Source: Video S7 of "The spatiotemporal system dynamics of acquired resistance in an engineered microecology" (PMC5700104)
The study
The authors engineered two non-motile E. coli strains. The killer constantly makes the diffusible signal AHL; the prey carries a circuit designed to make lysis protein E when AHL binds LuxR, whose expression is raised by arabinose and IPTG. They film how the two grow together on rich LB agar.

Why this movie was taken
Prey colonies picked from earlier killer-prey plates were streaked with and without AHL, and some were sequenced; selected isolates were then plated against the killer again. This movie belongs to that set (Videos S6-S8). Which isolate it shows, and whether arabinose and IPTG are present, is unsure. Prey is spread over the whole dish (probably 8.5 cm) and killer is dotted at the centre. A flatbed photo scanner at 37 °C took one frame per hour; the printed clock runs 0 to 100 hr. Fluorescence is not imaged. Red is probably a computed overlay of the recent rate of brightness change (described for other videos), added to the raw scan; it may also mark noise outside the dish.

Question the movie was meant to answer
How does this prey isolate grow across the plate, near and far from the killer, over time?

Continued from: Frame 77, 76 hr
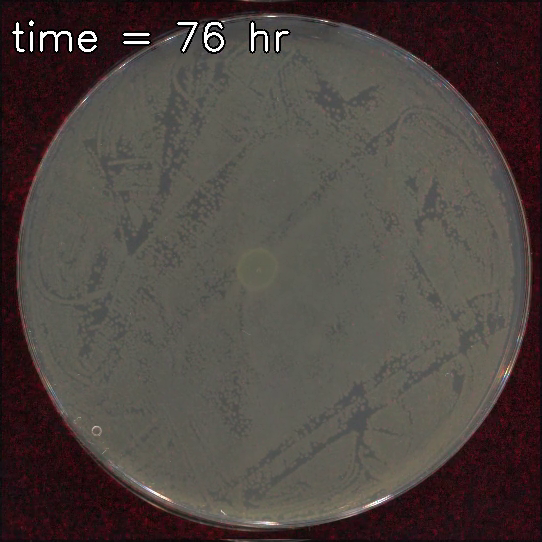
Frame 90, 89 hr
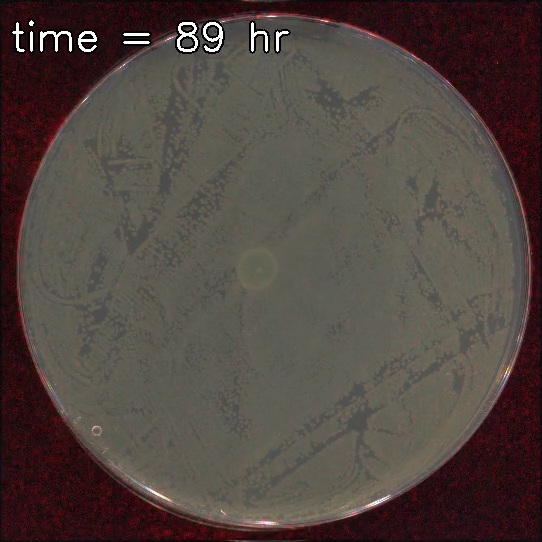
The prey remains in its plate-wide standstill for another 13 hours, with no new response around the killer or in the outer lawn. Rounded islands in the sparse strips keep their shapes and the gaps between them stay open. Prey is therefore neither expanding into bare agar nor being lost in visible patches, as expected of non-motile cells that have used up accessible nutrients. The stronger signal along one side of the wall at 89 hr lies mostly outside the dish, so it is not a new wave.

The lawn's tone keeps warming slowly, and the killer's rim stands out slightly more. Drying agar, ageing cells or slow pigment changes could do this without division. Any widening of the killer is still only a few tenths of a millimetre since the mid-60s at most, so edge growth, if real, is minimal.

Dense prey still borders the killer. That shows durable coexistence, but slow death balanced by regrowth would be invisible, and non-growing cells resist protein E, so the circuit's state remains unresolved.

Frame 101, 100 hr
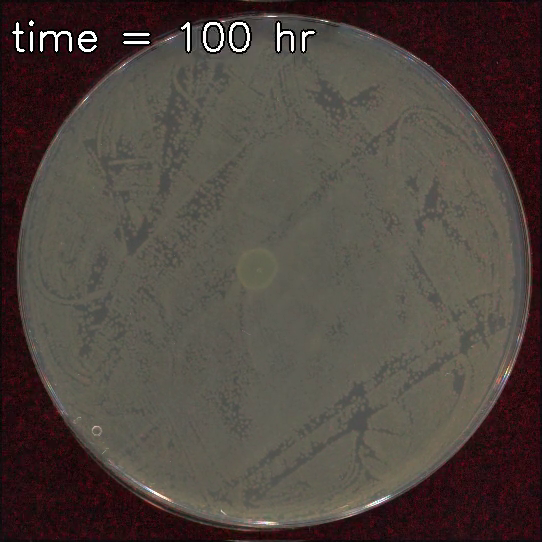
The prey ends the movie in the same plate-wide standstill: over these last 11 hours no response restarts, the rounded islands and the gaps between them keep their shapes, and dense prey still borders the killer. The killer keeps its outline, and signal along the wall only flickers. The lawn's slight further warming in tone probably reflects ageing cells or drying agar, not division.

Taken together, this isolate formed a lawn near and far from the killer at much the same time, limited mainly by seeding, and no killing zone ever cleared. Strong, complete AHL-triggered lysis is therefore unlikely, favouring a broken, weakened or uninduced circuit. Yet the prey was not indifferent: a pulse starting at the killer's rim crossed the plate from about 17 hr and left a smoother lawn, brighter by half or more of its first-growth gain, most simply a second round of growth. AHL, nutrients or another killer product could start it; the same isolate without the killer, and with a killer that makes no AHL, would be needed to separate them.

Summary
Non-motile killer and prey *E. coli* share one agar plate. The killer makes AHL, which diffuses outward and would trigger protein E lysis in prey with an intact, induced circuit. The killer spot appears by 5-7 hr and the prey from about 8 hr. Thinly seeded ground fills in between 11 and 14 hr, including beside the killer, and by 16-19 hr most prey slows, probably from nutrient or oxygen shortage.

From about 17 hr a second response starts in prey at the killer's rim and moves outward at roughly 1-1.5 mm/hr. Each neighbourhood changes for about 8-9 hr and then falls quiet, giving a disc at 25 hr and a ring by 27-31 hr. The outermost lawn joins almost together at 37-39 hr, the quiet zone reaches most of the wall by 47-48 hr, and the last spots fade by 56-59 hr. The lawn left behind is brighter, smoother and warmer in tone, while bare ground changes little. Both strains then stay at a standstill to 100 hr; the killer barely spreads and no halo clears.

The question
This isolate grew near and far from the killer at similar times, with its early gaps set mainly by seeding. By 16 hr prey beside the killer had brightened at least as much as distant prey, and no zone cleared later. Prey near the killer entered the second phase first, and prey near the wall about 20 hr later. That phase is a net gain in scatter, by about half of the first-growth gain far out and more near the killer. The movie therefore answers the growth question clearly in timing, pattern and direction (11-16 hr, 25-37 hr, 100 hr), though brightness also depends on cell size and pigment. Strong killing is unlikely: another plate of the study, with a central spot (Video S4), shows what loss looks like here, a dim halo and later a dimming wave. Whether this circuit is mutated, weakened or uninduced is not answered, since arabinose and IPTG are uncertain.

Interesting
1. The prey's front keeps a nearly steady speed, about 1.4 mm/hr, from 20 to 36 hr and then speeds up near the wall. A fixed diffusing source usually gives a slowing front, so responding prey may relay the cue, for example through released nutrients or pH; *E. coli* in LB raises its medium to about pH 8.5 (PMC7693008). Video S6 shows a very similar pulse, but in Video S8 the collar stays within a few millimetres of the central spot and no pulse travels, so a killer spot alone may not suffice; the isolate or the plate's condition may matter. Sure of the speed, unsure of the relay. Test: spot purified AHL, an AHL-null killer or spent medium on each isolate, with a pH dye in the agar.

2. The pulse looks like second growth in nearly stationary prey, by a switch to another nutrient or by feeding on dead neighbours. Growth should make cells open to protein E, since stationary cells do not lyse but do so once growth resumes (PMC5029484). A bright, uncleared lawn after the pulse is thus better evidence for a weak or inactive circuit than late coexistence is. Sure of the gain, less of its cause. In a prey-only plate (Video S5) no pulse crosses by 59 hr; local patches appear only later. Test: viable counts, live/dead staining and extracellular DNA inside, within and beyond the ring, and prey lacking the lysis gene.

3. The killer spot, weakest at 21-22 hr, brightens again by 25 hr about as strongly as the prey around it, latterly at its rim, and stops by 31 hr without widening. Killer cells, or prey under the drop, may join the same second growth. Moderate confidence. Test: separate growth reporters in killer and prey, with the killer also spotted alone.

